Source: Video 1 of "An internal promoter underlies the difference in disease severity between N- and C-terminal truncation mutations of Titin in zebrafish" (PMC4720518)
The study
The authors use CRISPR/Cas9 to make six zebrafish lines with truncating mutations in ttna, a zebrafish gene for the giant sarcomere protein Titin. Three mutations are towards the N-terminus (n1, n2, n3) and three towards the C-terminus (c1, c2, c3). They compare heart and skeletal muscle in homozygous mutants and wild-type fish.

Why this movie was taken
It is part of the basic description of the heart in these lines. It shows live embryos at 72 hours post-fertilization, filmed with a high-speed camera (100-250 frames per second) on a stereo microscope with a 10x objective. The image is greyscale with no fluorescent marker. Genotype is printed top right: the first frame is wild-type (wt/wt) and the last is a homozygous C-terminal mutant (c3/c3). The clips appear to follow one another in a single panel; which other mutants appear in between is not certain. A clock is printed top left, probably in seconds; it may restart with each clip. Scale bar 100 µm.

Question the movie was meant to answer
How does the heart move in wild-type embryos and in embryos with each type of ttna truncation?

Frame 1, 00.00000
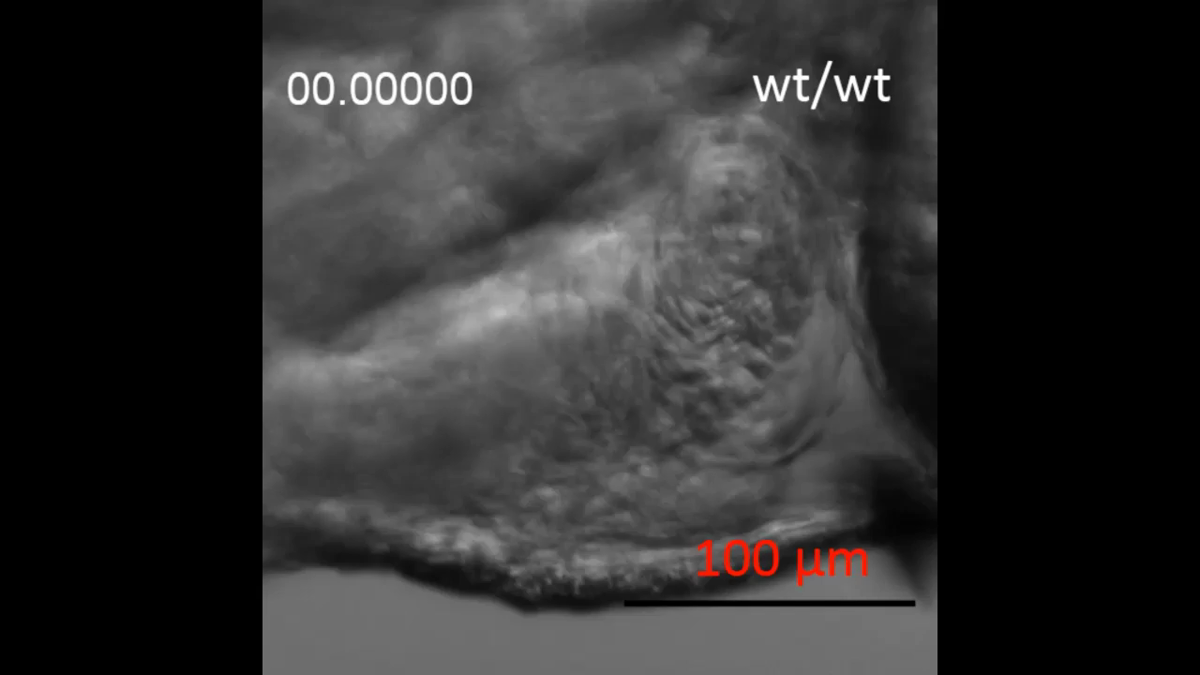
This is a living zebrafish heart at 72 hours: a two-chambered pump, with cardiomyocytes wrapped around an endocardial lining and suspended in the fluid-filled pericardial sac. In a fish of this age, blood enters through the sinus venosus, the thin-walled atrium contracts first, and the impulse pauses at the atrioventricular canal before the ventricle squeezes blood into the outflow tract. In each sarcomere, Titin runs from Z-disc to M-line, helps assemble and centre the thick filaments, and acts as a spring resisting stretch. The three N-terminal truncations fall in the Z-disc, proximal I-band and mid I-band, so any truncated protein would keep the Z-disc end and at most part of the spring. The three C-terminal ones fall in the A-band, so they could spare the spring but lose part or most of the rod that binds thick filaments, along with the M-line end (PMC7912658). The experiment asks whether the two kinds of truncation weaken the beat differently.

This wild-type embryo sets the reference. Its heart fills much of the pericardial sac, leaving only a small clear wedge of fluid, so there is no obvious oedema, the swelling common in zebrafish with failing hearts. The coarsely grained, rounded region beside that wedge is probably a blood-filled chamber, perhaps the atrium, its grain coming from packed erythrocytes and overlying wall. One still cannot establish the chamber's identity, the phase of the beat or its strength; those need the wall movements that follow.

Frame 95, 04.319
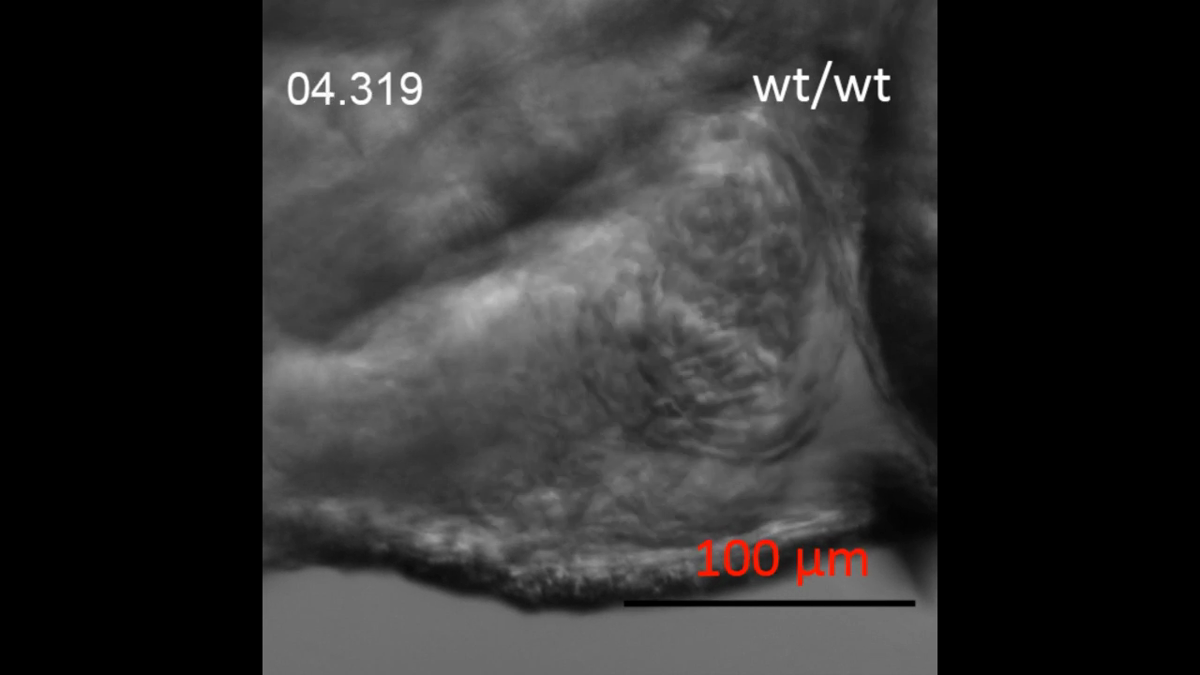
The wild-type heart beats strongly and regularly, with two neighbouring compartments filling in turn while the surrounding body wall stays still. At 0.8, 2.9 and 3.4 s a sharp convex chamber border bulges toward the pericardial wedge, and the compartment above it turns pale and loses its coarse grain. A quarter of a second before or after, at 0.6, 1.0, 3.1 and 3.6 s, that border is gone and erythrocyte grain fills the upper compartment again, as it does now.

One chamber therefore empties as the other fills, which is what an atrium emptying into a ventricle should look like. The pale, emptied compartment is probably the atrium in systole and the bulging one the filling ventricle, although the two overlap here and blood cannot be followed through the canal. At 1.2 s the grain looks swirled, supporting moving blood as its source.

The upper compartment pales about eight times in 4 s, giving roughly 1.9 beats a second if no beat falls between the moments shown about 0.2 s apart. Underneath, intact Titin presumably keeps thick filaments centred as myosin shortens each sarcomere, then resists overstretch during filling. The pericardial space does not enlarge.

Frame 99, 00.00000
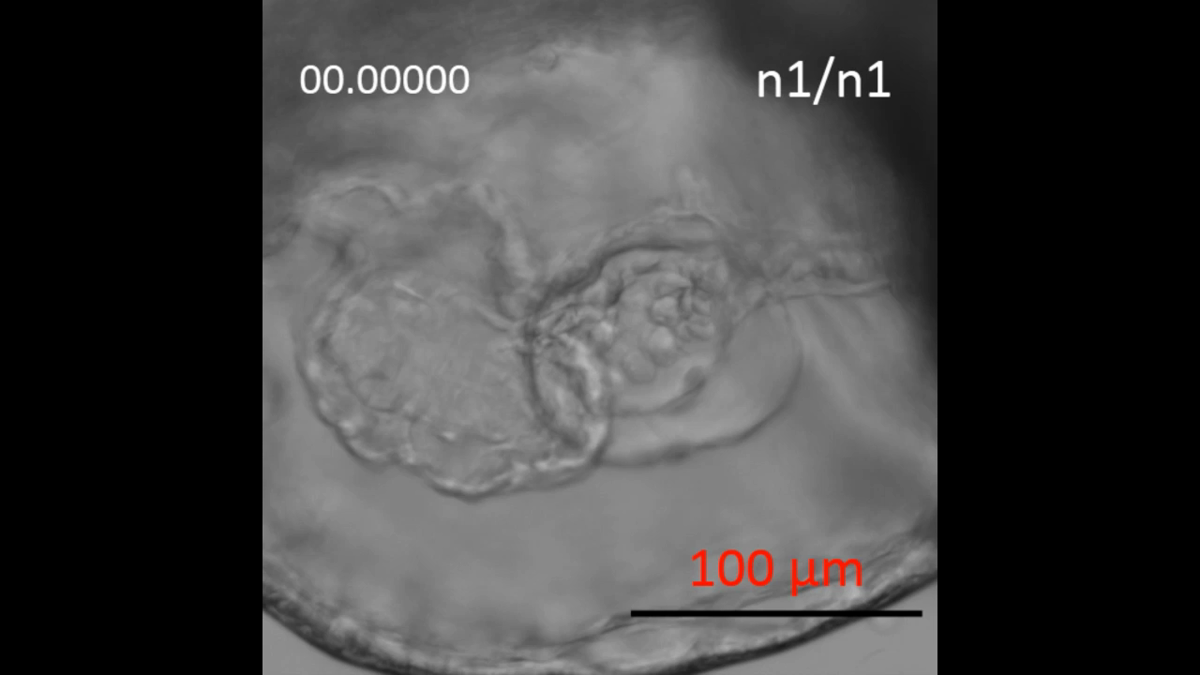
This is a different animal, an n1/n1 homozygote with a truncation near Titin's N-terminus, and its heart already looks like a failing pump. Clear fluid separates the heart from the body wall on most of its ventral side, where the wild-type heart nearly filled the sac. This is pericardial oedema, which in zebrafish commonly follows poor cardiac output and fluid backing up, though one still cannot show the cause.

The chambers are now easy to separate. The larger one, with a thick, scalloped wall of bulging cells, is probably the ventricle, and it holds few obvious erythrocytes. Beyond a narrow waist, probably the atrioventricular canal, the smooth, thin-walled chamber is probably the atrium. Individual erythrocytes cluster within its inner contour, perhaps endocardium, and a clear gap separates this from the outer wall. That gap could be cardiac jelly or overlapping folds.

Pooled blood would fit a ventricle whose sarcomeres assemble poorly without most of Titin, but whether either chamber contracts needs later frames.

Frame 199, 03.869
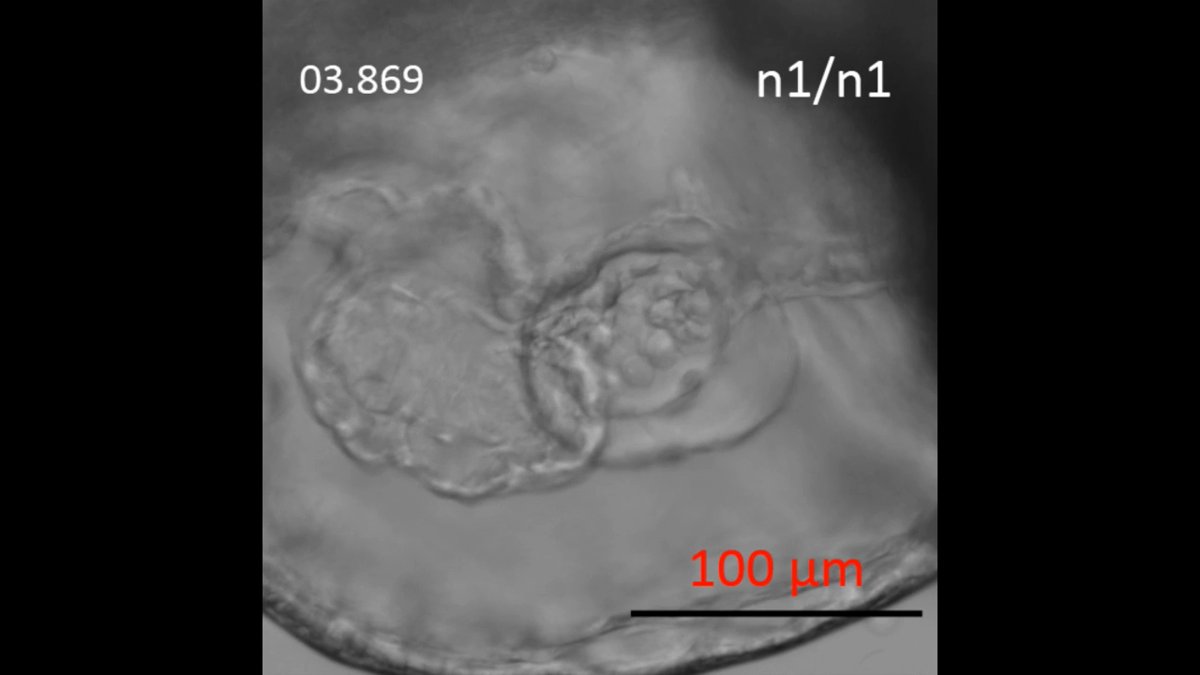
The n1/n1 heart is not pumping effectively, but it is not motionless. Apart from a slow shift of about 1 µm shared with the body wall, the presumed ventricle holds its outline and wall folds to within about half a micron throughout these 3.9 s, with no measurable change in chamber area. The presumed atrium instead twitches repeatedly: its clustered erythrocytes and the waist jump to and fro by about 1.5 µm, at 0.2, 0.9, 1.5, 2.2, 2.8 and 3.5 s among others, and the grainy inflow region rearranges in step. The erythrocytes keep nearly the same arrangement, so they are jostled with little or no forward flow.

A movement that keeps returning at this pace is probably a weak beat arising near the sinus venosus, where zebrafish pacemaker cells sit. It repeats about 1.6 times a second, or nearer 4 if beats fall between the moments shown.

The truncation probably leaves ventricular sarcomeres too disordered for myosin to shorten the cells. Failed conduction could look the same, and neither sarcomeres nor calcium are visible here. In other ttn.2 truncation lines heart rate was normal although both chambers contracted poorly (PMC12854356), which favours failed force over failed excitation. The oedema persists without measurable change, as expected for fluid that builds up over hours. In other work, zebrafish embryos stay viable without a heartbeat (PMC12289310).

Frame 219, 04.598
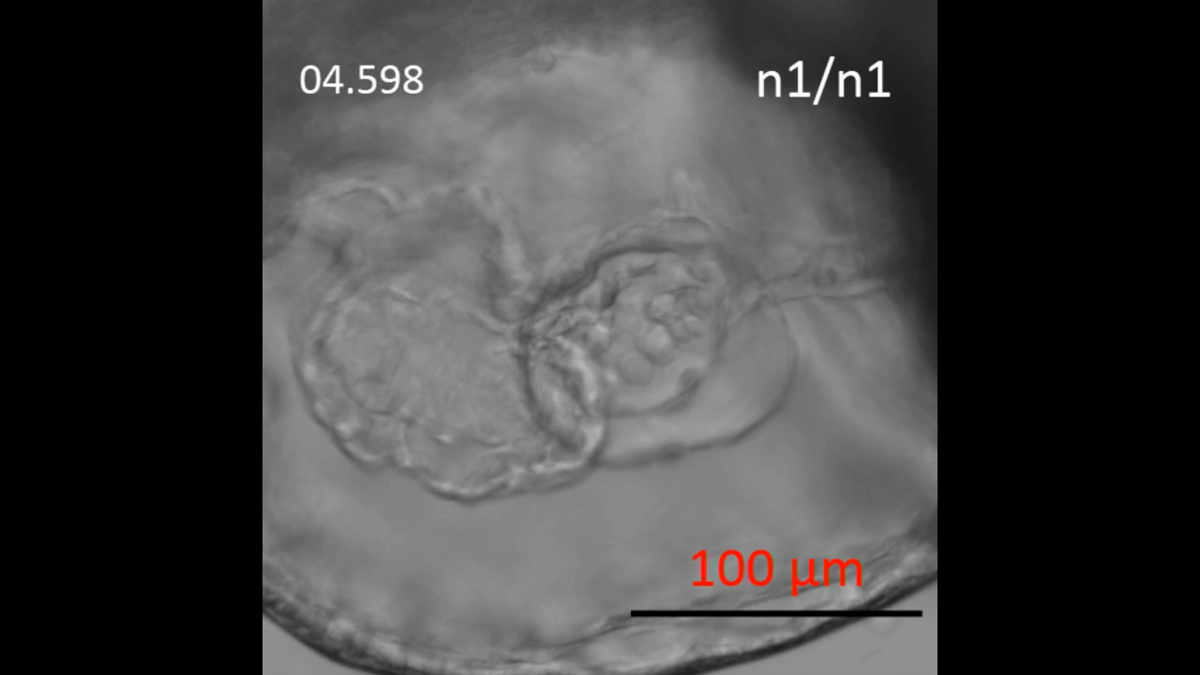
The n1/n1 atrium twitches again while its ventricle stays still. Between 3.87 and 4.05 s the clustered erythrocytes and the waist jump by about 1.5 µm, and the inflow region, probably the sinus venosus, changes its arrangement with them. By 4.23 s they have largely settled back. The outer atrial wall and inflow region then shift by a smaller amount, under 1 µm, at 4.60 s. The ventricular outline stays put to within a few tenths of a micron.

Excursions this quick, repeating those seen earlier in the clip, fit a weak contraction better than slow drift, so they support a surviving pacemaker beat at the inflow end. Whether the impulse reaches the ventricle is not visible. The silence there could still mean sarcomeres too disordered to shorten, or failed conduction. The erythrocytes are jostled within the atrium, with no visible passage into the ventricle.

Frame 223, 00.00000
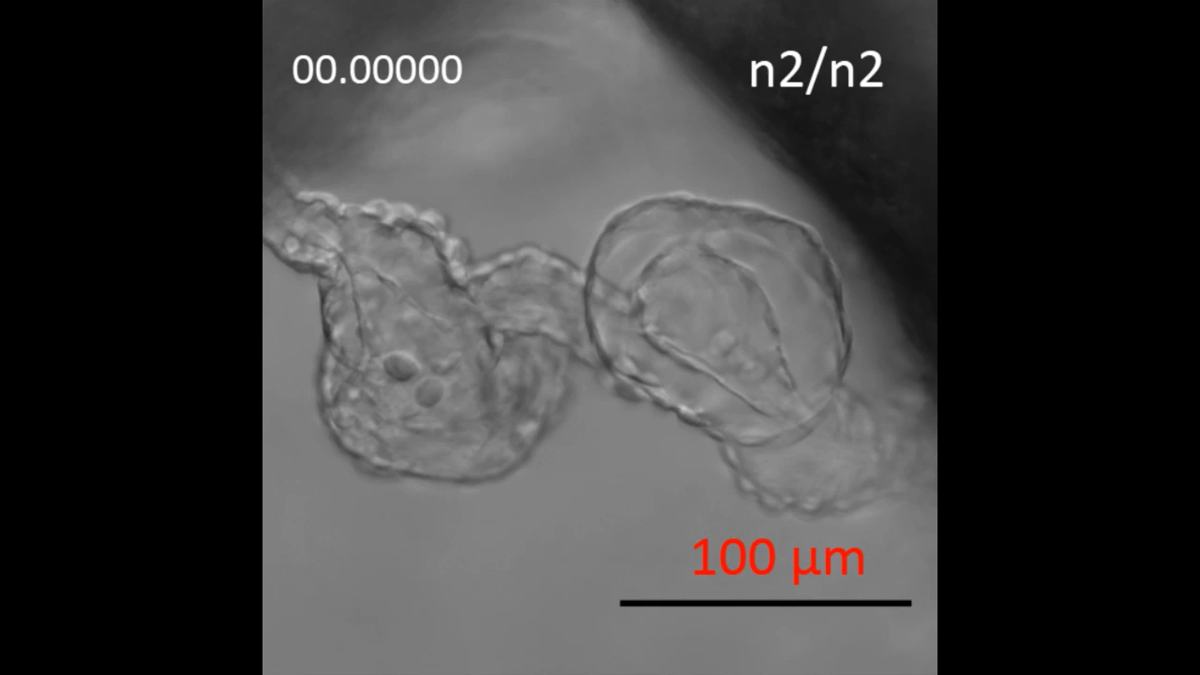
A second N-terminal homozygote, n2/n2, also has the anatomy of a failing heart. Clear pericardial fluid surrounds nearly the whole organ, and the chambers look pulled out into a string between their two attachments, as oedematous zebrafish hearts often do. The beaded-walled chamber tapering toward the presumed outflow tract is probably the ventricle. A long, narrow atrioventricular canal joins it to a smooth, thin-walled atrium, with the sinus venosus probably beyond.

Inside the atrium, a collapsed inner contour, probably endocardium, lies roughly 15–20 µm from the outer myocardium. Its separation on several sides makes a real space, perhaps swollen cardiac jelly, likelier than the overlapping folds considered for n1. Low filling pressure could leave the endocardium collapsed like this. The ventricle contains only two obvious round cells, perhaps stray erythrocytes, so little blood seems to reach it.

The shared defects suggest a common effect of early truncation, but one still cannot show whether this heart beats.

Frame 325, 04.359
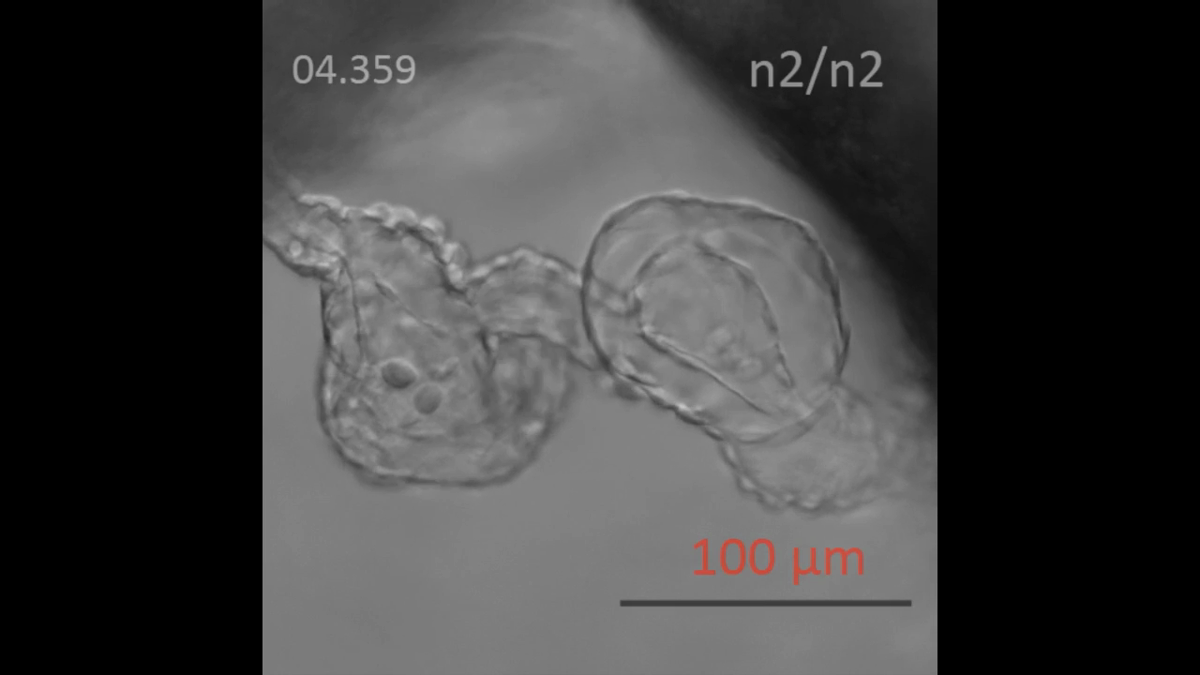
The n2/n2 heart rocks to and fro with a regular small rhythm yet drives no visible circulation. The atrium and canal swing toward the ventricle at about 0.4, 1.0, 2.1, 3.1, 3.8 and 4.4 s and back at 0.6, 1.2, 2.3, 2.9, 3.6 and 4.2 s, travelling some 2–4 µm while the body wall moves by less than 1 µm. The two sides of the atrial wall travel together, so the chamber is carried along and hardly narrows. Its collapsed inner contour never refills.

The ventricle is moved as well. Each time the atrium swings toward it, its free walls go outward by roughly 1–1.5 µm, its area grows by about 1%, and the same two round cells slide 2–3.5 µm away from the outflow attachment, which scarcely moves. The cells then return and are never ejected. A ventricle that swells slightly as the atrium approaches is probably being stretched or filled by the push, not squeezing, although a feeble shortening on the return stroke cannot be excluded.

The rhythm, about 1.7 strokes a second or twice that if beats fall between the moments shown, fits a surviving inflow or atrial beat. Loss of most of Titin probably leaves ventricular sarcomeres unable to shorten the cells usefully. Failed conduction could also explain this.

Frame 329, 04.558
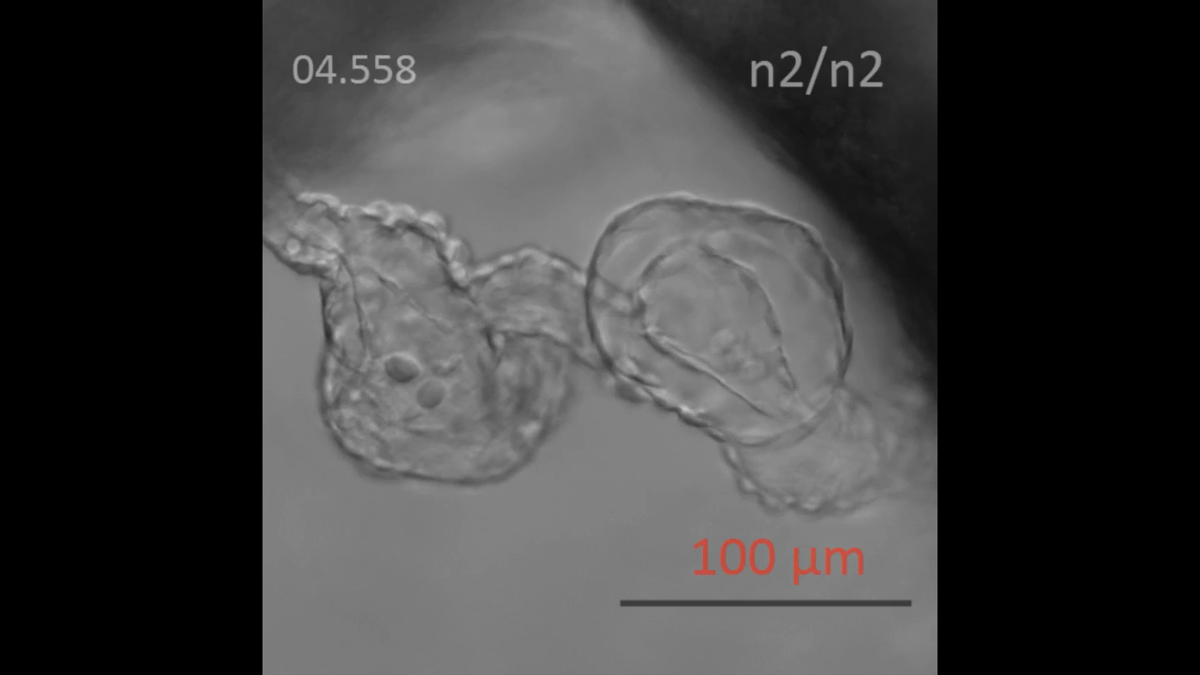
The n2/n2 heart completes the return half of its stroke within 0.2 s. The atrium swings away from the ventricle by about 1–1.5 µm, with both sides of its wall and the collapsed inner contour moving together, so it is again carried along more than squeezed. A weak beat near the inflow, or its relaxation, probably drives this; one cannot tell which phase this is.

The ventricle rebounds with it. Its lower wall moves back in by about 1.5 µm, the wall beside the two cells returns by a similar amount, and the cells slide back about 2.5 µm toward the outflow, undoing the slight distension of a moment before. The outflow attachment shifts by less than 1 µm. Elastic recoil of a passively stretched wall would look like this, and so would a very feeble ventricular contraction. Either way the two cells stay inside. The residual rhythm is mechanically ineffective, and this still does not separate sarcomere failure from failed conduction.

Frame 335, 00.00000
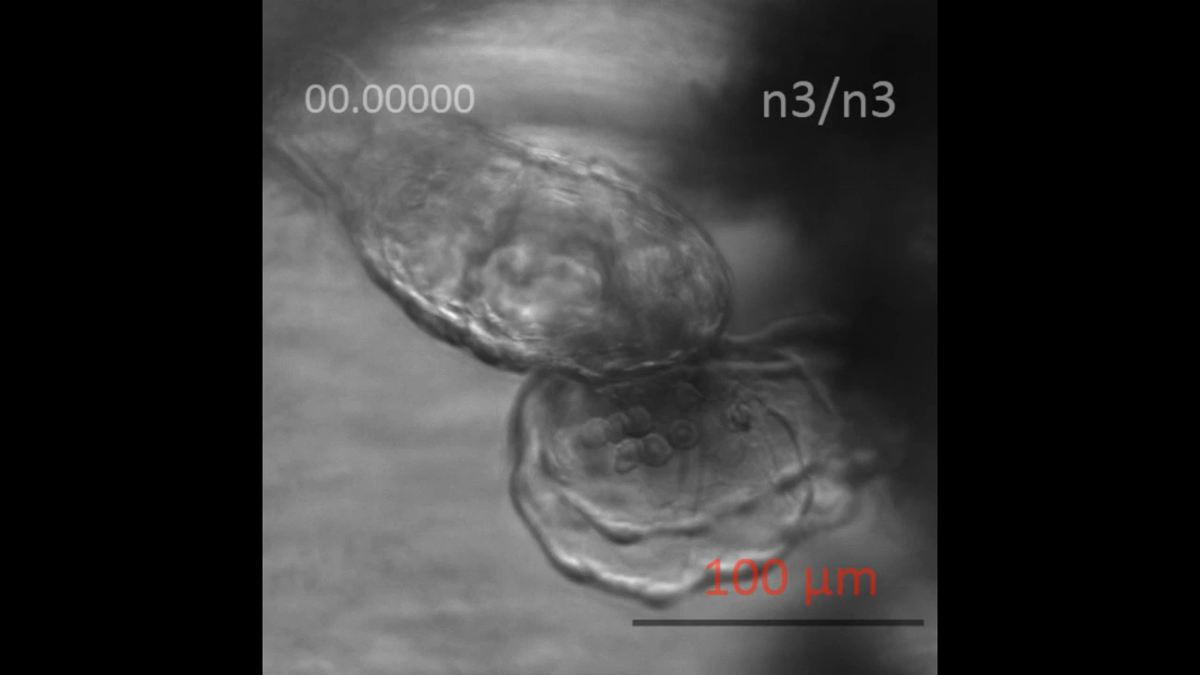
A third N-terminal homozygote, n3/n3, shows the same failing anatomy as n1 and n2. Clear fluid occupies the pericardial space beside both chambers, consistent with oedema. The larger, thicker-walled chamber tapering toward the presumed outflow tract is probably the ventricle, and the thin-walled chamber tucked against its broad end is probably the atrium.

The atrium again has a slack inner contour, probably endocardium, roughly 10–20 µm inside the outer wall, so a separated lining now appears in all three N-terminal mutants. A handful of individually distinct erythrocytes cluster within it, as expected if blood pools or few cells arrive. None is obvious in the ventricle, though its denser texture could hide some.

The chambers abut or overlap here, whereas n2's were joined by a long canal. That stretching is therefore not a constant feature of early truncation and may depend on the degree of oedema or the embryo's orientation. Whether this ventricle is also silent cannot be judged from one moment.

